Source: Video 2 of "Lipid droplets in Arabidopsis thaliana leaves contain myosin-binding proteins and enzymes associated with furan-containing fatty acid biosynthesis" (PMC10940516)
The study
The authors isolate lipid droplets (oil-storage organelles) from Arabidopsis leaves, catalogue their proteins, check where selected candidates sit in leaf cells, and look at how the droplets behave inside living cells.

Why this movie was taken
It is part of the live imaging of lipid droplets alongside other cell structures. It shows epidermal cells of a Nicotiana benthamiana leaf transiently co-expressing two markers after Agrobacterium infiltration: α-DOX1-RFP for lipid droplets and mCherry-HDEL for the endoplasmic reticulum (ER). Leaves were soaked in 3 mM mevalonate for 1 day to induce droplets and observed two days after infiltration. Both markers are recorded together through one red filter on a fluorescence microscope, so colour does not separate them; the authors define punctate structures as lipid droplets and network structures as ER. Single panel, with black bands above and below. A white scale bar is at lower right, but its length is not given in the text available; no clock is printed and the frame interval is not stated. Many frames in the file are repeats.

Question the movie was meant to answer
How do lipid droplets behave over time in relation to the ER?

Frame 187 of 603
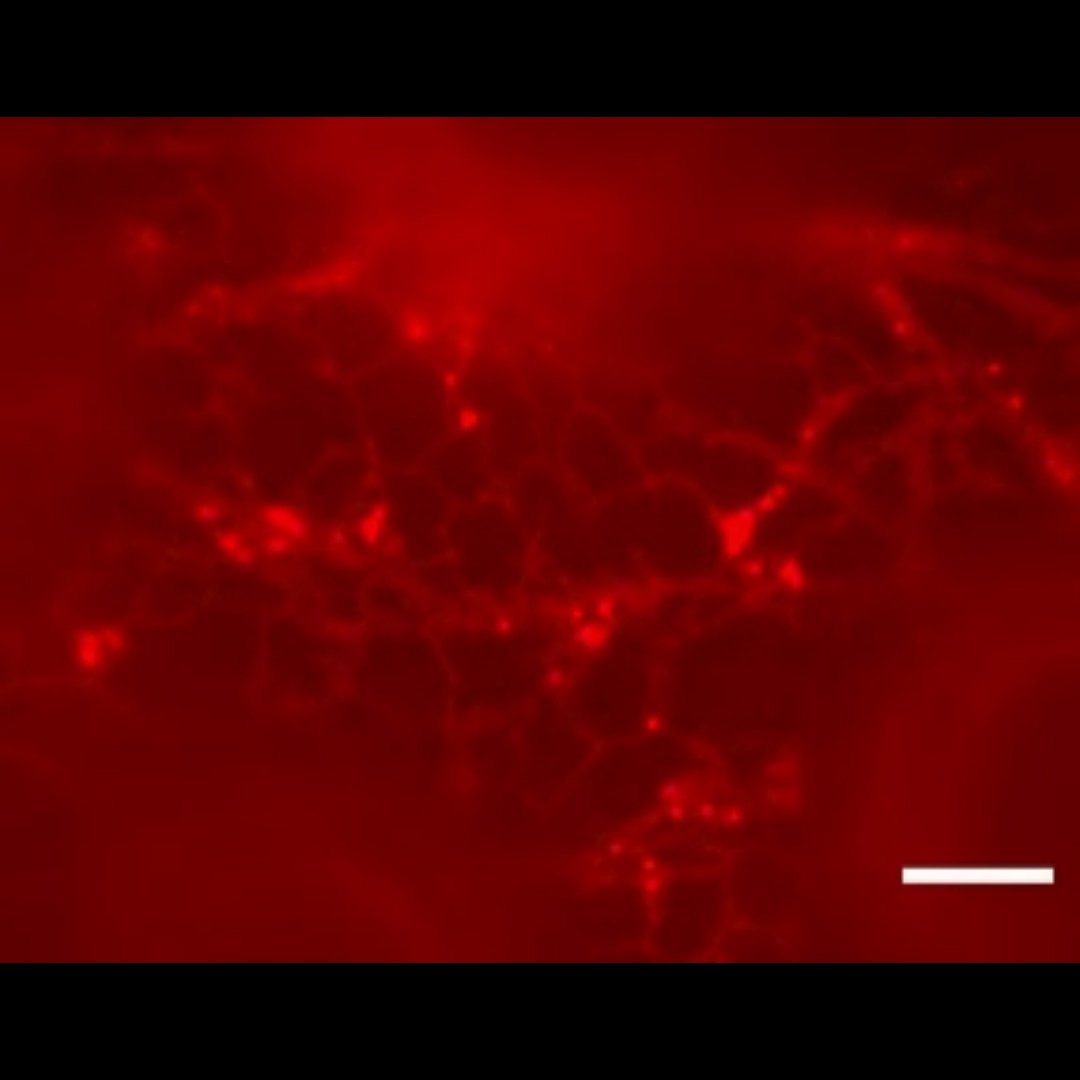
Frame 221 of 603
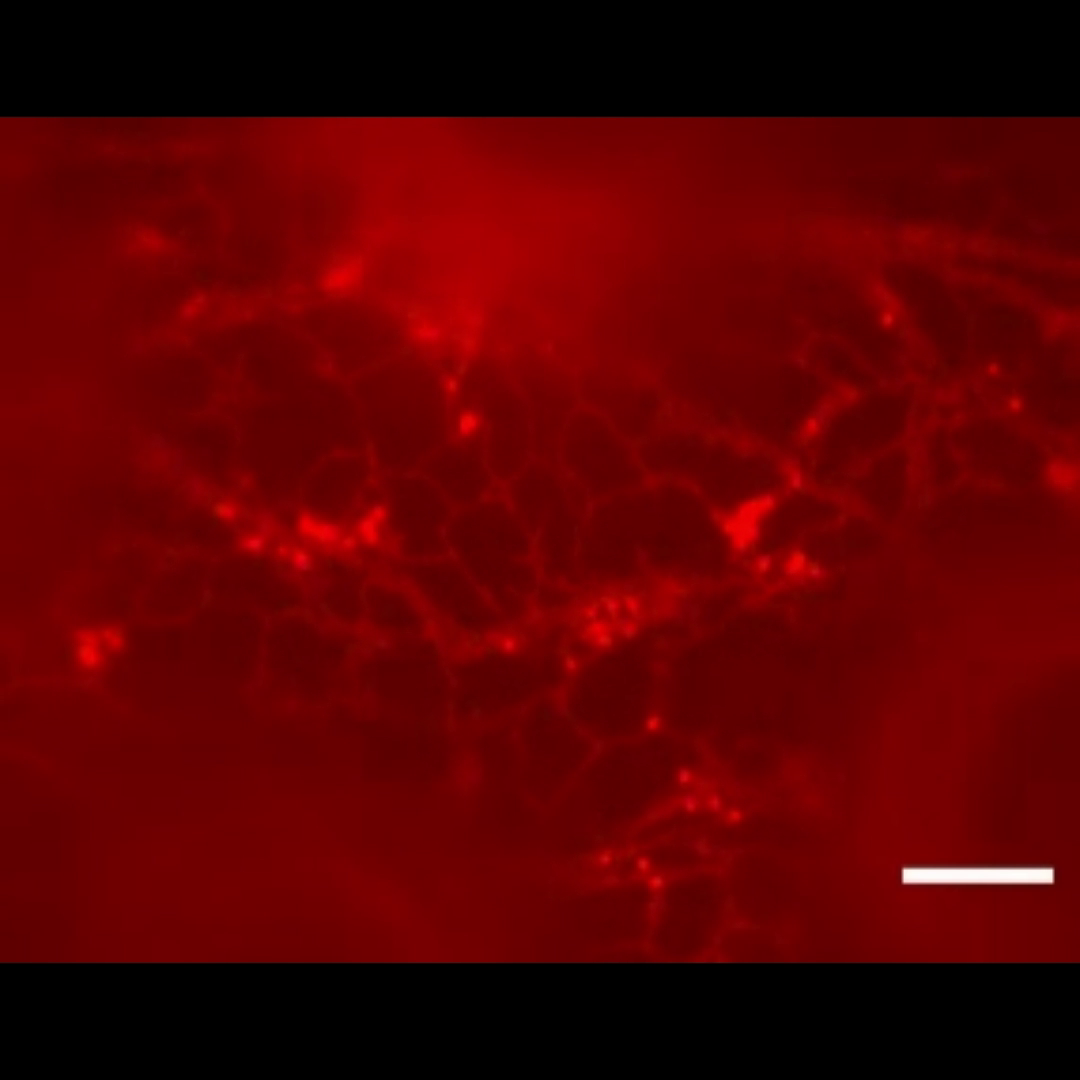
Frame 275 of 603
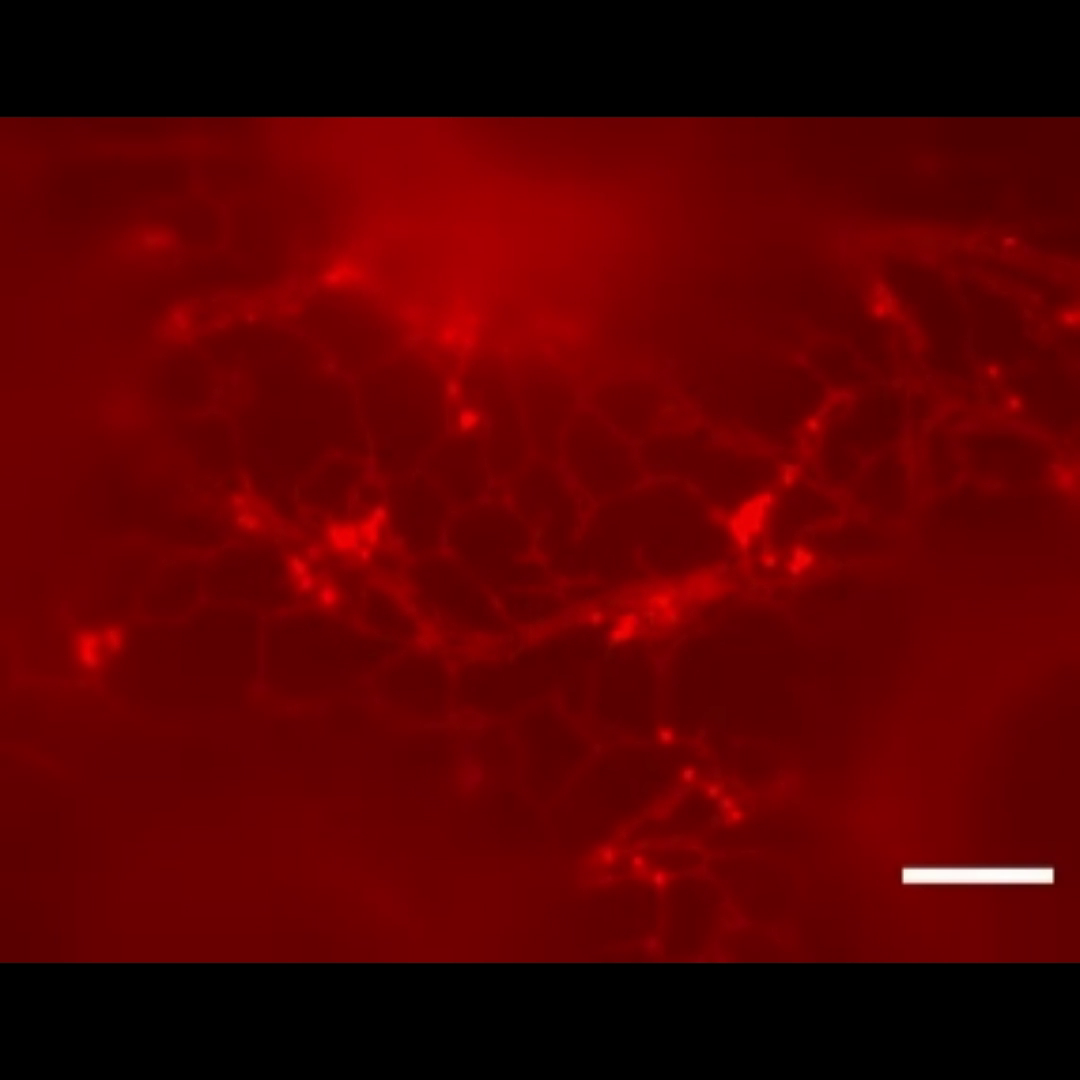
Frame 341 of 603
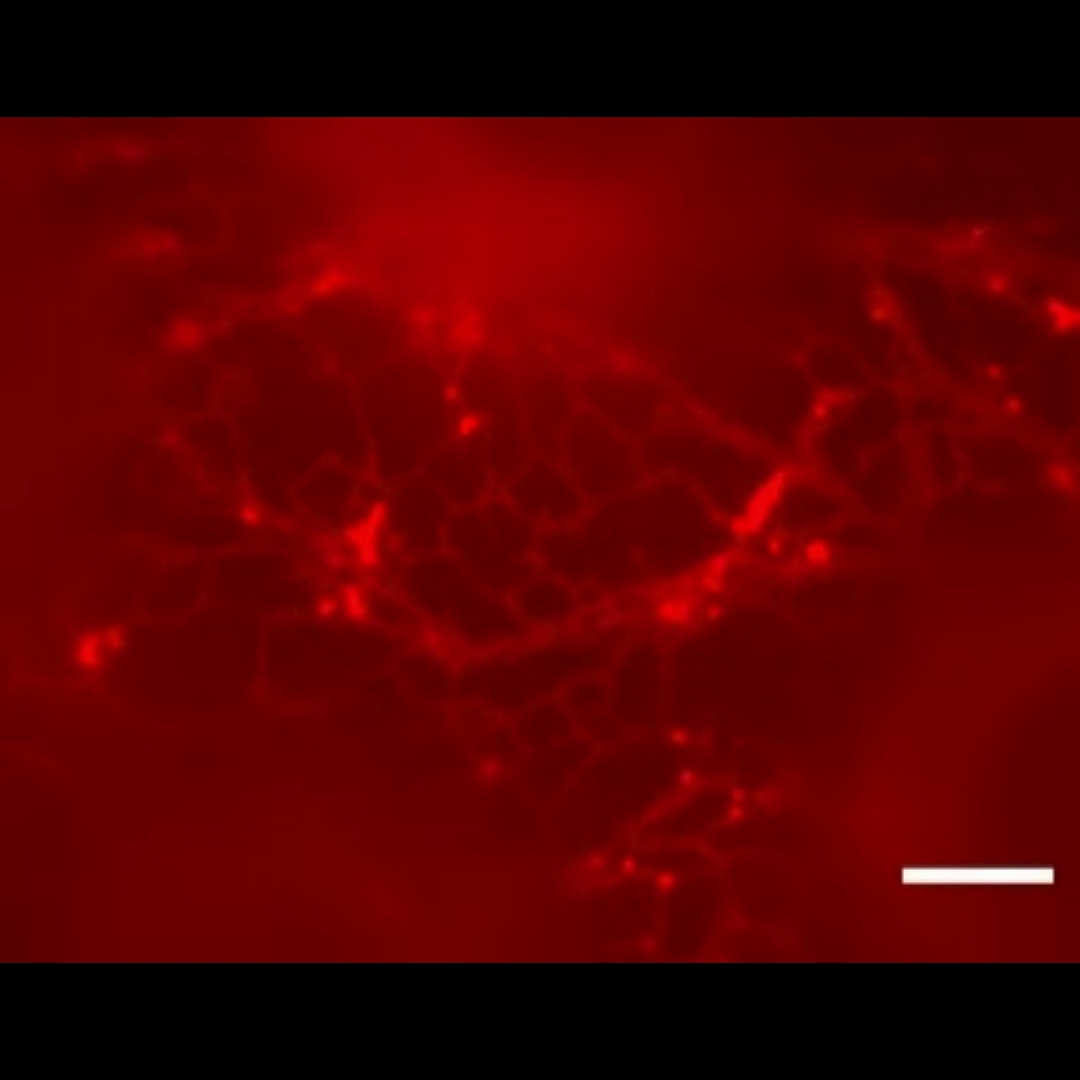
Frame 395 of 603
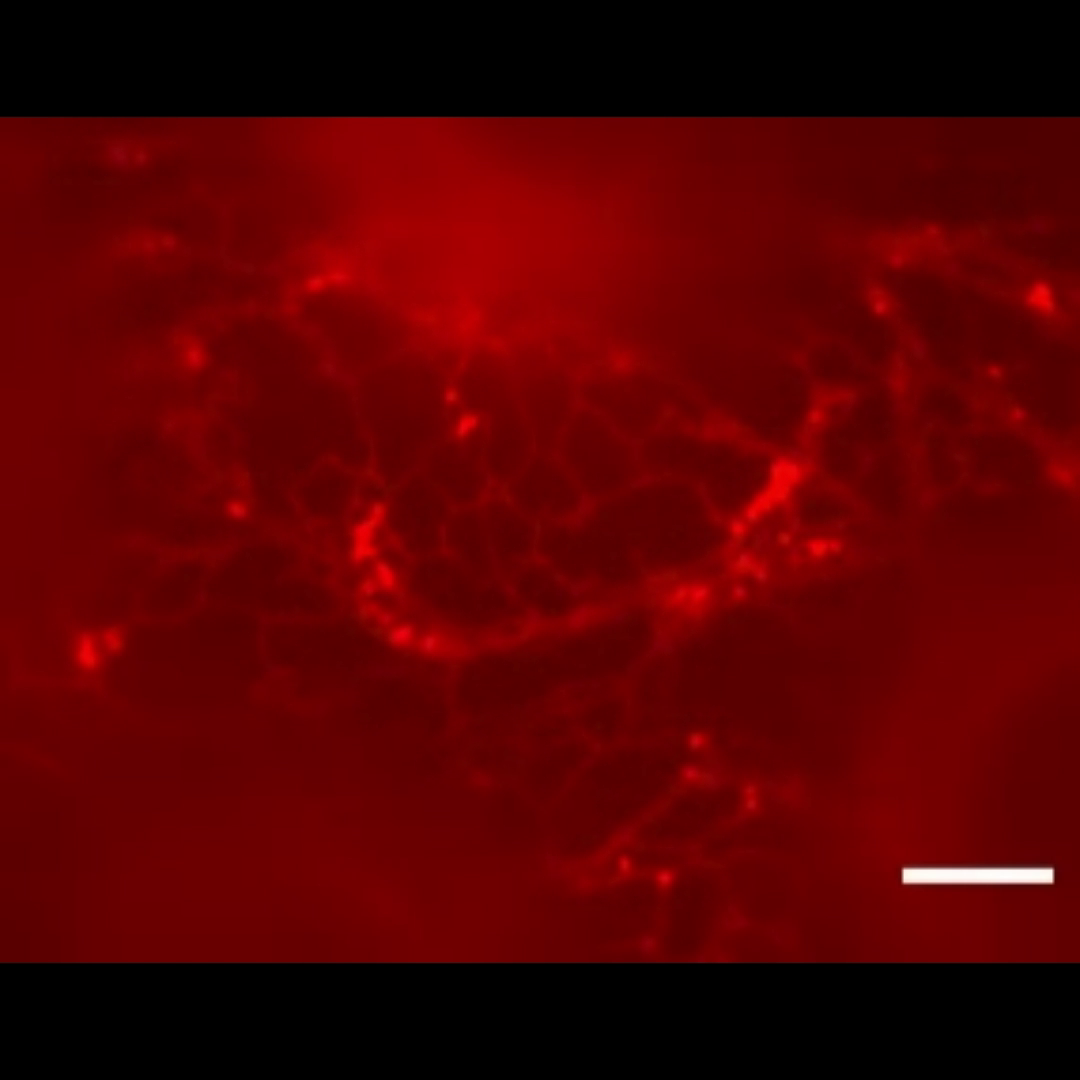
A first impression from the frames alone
One ER junction acts as a collecting node for droplets arriving along several routes. At the start this site holds three or four bright bodies and few free puncta. From about frame 395 many separate puncta surround it. The old central group arrives by about 515, the second convoy is approaching at 601, and a droplet on the strand above also moves toward it late on. Net movement along the central route is toward this node, apart from local reversals, and no comparable outflow is seen. Undirected stop-and-go motion would not be expected to fill one site. Inference: actin tracks of suitable polarity may converge here, or the site may retain droplets, for example at an ER exit, plastid or plasma-membrane contact. Some of the rise in puncta is local unpacking of the original bodies, so the budget needs to be counted.

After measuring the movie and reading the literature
Oil droplets queue briefly at an ER junction
In one leaf cell, oil droplets riding one way along an ER strand bunch at a junction, but the bunch itself creeps onward, some droplets leave by the next strand and a lasting gain is not established, so this looks more like a passing traffic queue than a special collecting site.

Lipid droplets in plant cells move with the ER, pausing often. The first reader saw droplets gather at one ER junction and suggested a collecting node with no comparable outflow. The test that matters most, a net droplet gain, did not come out clearly. Of five intensity measures at the junction, three rise by 30-65% after bleach correction, but the two tuned to droplet size end 6-8% lower. Automatic spot counts are flat. Clipping, and an ER marker in the same channel, stop either group of measures from deciding.

Arrivals are clear. Flux along the central cable runs toward the junction at 3 of 3 gates, and a mirror test reverses the sign. Kymographs show two bundles entering. By eye, separate puncta rise from 3-4 bodies to about ten, although one original body visibly splits.

The missing outflow is not correct. On the strand above, movement is outward at 4 of 4 gates, weaker than inflow over the whole clip but close to it in the last third. One bead leaves the junction's edge and at least two more climb away after about frame 465. The spot on the upper-left strand approaches late without arriving, so nearly all measured input uses one route.

The junction is not fixed. Its large bright body moves about 80 pixels, roughly 5 micrometres if the bar is 10, along with the traffic. The one other junction measured, upstream, rises and then falls by 5 of 5 methods, though after bleach correction it ends 12-75% above its start. It fills mainly early and exports mainly late.

The best reading, for this one cell, is a one-way stream of droplets and ER that bunches and moves on. What is seen is direction, arrival, departure and motion of the bunch. What is untested is why it bunches and what drives it: there is no actin, myosin, plastid or plasma-membrane channel. A retaining site remains possible, since inflow exceeds outflow by most gate pairs and the round body never disperses. Movie S1 has no ER marker and cannot test this.

The source paper reports that droplets move with the ER and sometimes pause, and Fig. 4B shows this field only to 8 seconds, before most arrivals. Supplementary Figs 2 and 4 are stills showing grouped droplets. Directed actomyosin transport of lipid bodies to a cell site and persistent ER regions as proposed anchors are already in print. What remains new is a small descriptive case, one cell and two junctions. Two-colour, longer recordings of dwell time at many junctions would decide.

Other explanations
1) True retaining site (ER-plasma membrane anchor, ER exit site, plastid) (about 10%). For: inflow exceeds outflow at most gates; 3 of 5 methods gain. Against: body travels about 80 px, droplets exit, droplet-scale signal does not rise. Not testable without markers. 
2) Convergent actin polarity from several routes (about 5%). For: a late approaching spot on the upper-left strand. Against: nearly all input uses one route and the upper strand runs outward. Not testable without actin. 
3) Mostly local unpacking, ER rearrangement or focus change with little net import (about 15%). For: droplet-scale filters and spot counts flat or down, one body splits, image step at 513/515. Against: individual tracks enter before and after that step. This can coexist with the queue. 
4) Stage drift or repeated frames: rejected.

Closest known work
Nearest is the source itself, PMC10940516 (opened): LDs move with the ER and along actin, and pause. Left as new: only a description that, in one cell, two junctions bunch droplets, one draining within seconds. 
PMC7073070 (opened, keyword passages): lipid bodies move directionally on F-actin by myosin XI to plasmodesmata. Same: directed transport to a site. Differs: Arabidopsis, oleosin marker, no ER junction budget. 
PMC4033215 (opened, keyword passages): persistent ER regions proposed as ER-plasma membrane anchors. Differs: no droplets in passages read. 
PMC13680970 (opened, keyword passages): in N. benthamiana, altering one organelle's motility changes that of others. Differs: mitochondria, peroxisomes, Golgi and ER in passages read. 
PMC10346980 (opened, keyword passages): pollen-tube LD movement needs actomyosin. Differs: cell type, no junction.

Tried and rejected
Spot counts in the node polygon: flat (19-28); merged, clipped bodies limit them. Nearest-neighbour tracks: seven mostly short boundary crossings, 5 in and 2 out, too few for a budget. Peak counts at gates: 4-7 in, 5 out, not a budget. My earlier statement that filling is real by intensity is narrowed, because droplet-scale filters show no net gain. Movie S1 kymographs were first drawn on wrong coordinates and redone. The step at 513/515 does not create the pile: puncta are there at 429-509.

